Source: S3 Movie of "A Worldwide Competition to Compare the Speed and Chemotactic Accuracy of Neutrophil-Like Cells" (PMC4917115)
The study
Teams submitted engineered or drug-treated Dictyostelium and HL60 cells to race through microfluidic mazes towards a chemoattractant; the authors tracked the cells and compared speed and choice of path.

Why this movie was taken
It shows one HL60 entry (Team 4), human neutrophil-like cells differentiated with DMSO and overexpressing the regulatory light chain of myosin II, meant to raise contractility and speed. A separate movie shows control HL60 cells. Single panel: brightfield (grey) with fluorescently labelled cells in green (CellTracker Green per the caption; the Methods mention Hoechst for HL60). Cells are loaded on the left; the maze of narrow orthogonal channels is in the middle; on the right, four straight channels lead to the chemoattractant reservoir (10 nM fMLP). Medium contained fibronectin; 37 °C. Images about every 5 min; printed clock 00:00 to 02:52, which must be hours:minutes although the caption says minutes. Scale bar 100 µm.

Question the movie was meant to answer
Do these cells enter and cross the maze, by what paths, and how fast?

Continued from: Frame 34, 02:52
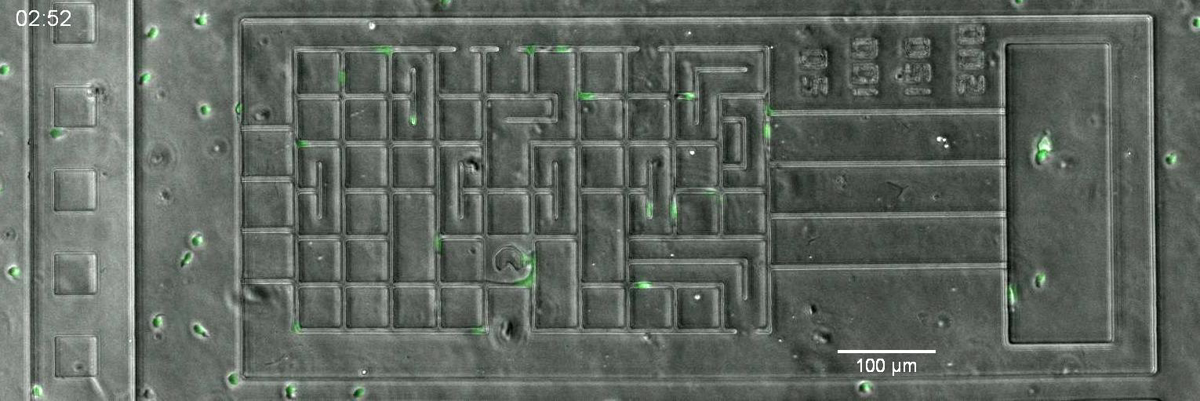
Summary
These DMSO-differentiated HL60 cells sense fMLP through Gi-coupled receptors. Actin pushes the front, while myosin II, here with extra regulatory light chain, should squeeze and release the rear. The movie shows shape and movement, not these molecules.

At 00:00 the cells are mostly rounded and none is in the maze. One enters by 00:10, and by 00:15 it lies stretched along the outer lane as others leave the loading channel. About six are inside at 00:41, spread over several lanes. From 00:31 until about 01:07 they turn, double back and circle, while the front stays near 40% of the way across. By 01:34 about 13 occupy the maze, and the leaders reach about 70% by at least three routes. The first cell nearly reaches the reservoir at 01:55 but probably runs back; one is clearly inside by 02:15. Several more cross by 02:52, but some leave the reservoir again, and 16-18 still search the maze. The population behaves like a biased search: persistent crawling, frequent wrong turns, net progress toward fMLP, and incomplete stopping at the source.

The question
The movie answers most of it. Entry is clear (00:15, 00:41), through several entrances. Crossing is also clear: the reservoir is empty at 01:34 and holds cells at 02:52, and the intervening frames show them running along the straight channels. Routes are varied and indirect, with outer lanes, inner branches, stubs and reversals; five-minute gaps and crossing cells make most full paths unreliable. Speeds are estimates: roughly 8-23 µm/min in the maze with slower pauses, and 25-45 µm/min in straight channels. From first entry it took about 105 minutes to reach the end of a straight channel and about two hours to enter the reservoir. In the paper's control movie, the first labelled cell is inside at 00:40 and one reaches the reservoir by 01:35, about 55 minutes later, with a final run near 45 µm/min. Far fewer control cells occupy the maze, at most about six, and loading differs. So this pair gives no sign that extra light chain hastens the first crossing or the straight run; one movie each cannot settle speed or accuracy.

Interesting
1. The leaders stalled together at one depth, then several routes advanced (00:31-01:34). Both outer lanes are interrupted there, so few channels lead on; poor reading of fMLP, uptake or degradation by cells, or relayed signals such as LTB4 could add to it. A late-forming gradient is less likely if this device behaves like similar mazes, where gradients persisted for over 3 h and primary neutrophils needed 93 ± 21 min to reach the fMLP source, often by indirect routes (PMC5789854). The stall is fairly certain, its cause unknown. Test with a fluorescent tracer, sparse loading, a mirrored maze and LTB4 receptor blockade.

2. Cells ran about twice as fast in straight channels as in the maze, and some probably ran away from the reservoir nearly as fast as toward it. Flow or a steeper gradient alone explains that poorly; lack of junctions, and so of competing fronts, explains it better. In HL60 cells, myosin II makes the rear of a strongly polarised cell resist new receptor input (PMC8595366), so extra light chain might favour persistence over correction; that is a guess. Confidence is moderate, since identities are uncertain. Test with 30-second imaging, beads, junction-free channels without fMLP, and ROCK inhibition in both lines.

3. One round cell crept about 70 µm along the outer wall in an hour, apparently passing the third entrance, before reaching or entering the lowest one. Responsiveness may be delayed rather than absent, through slow polarisation or variable differentiation or light-chain expression. Confidence is low, from one imperfectly tracked cell. Test by measuring differentiation markers and tagged light chain in individually tracked cells.

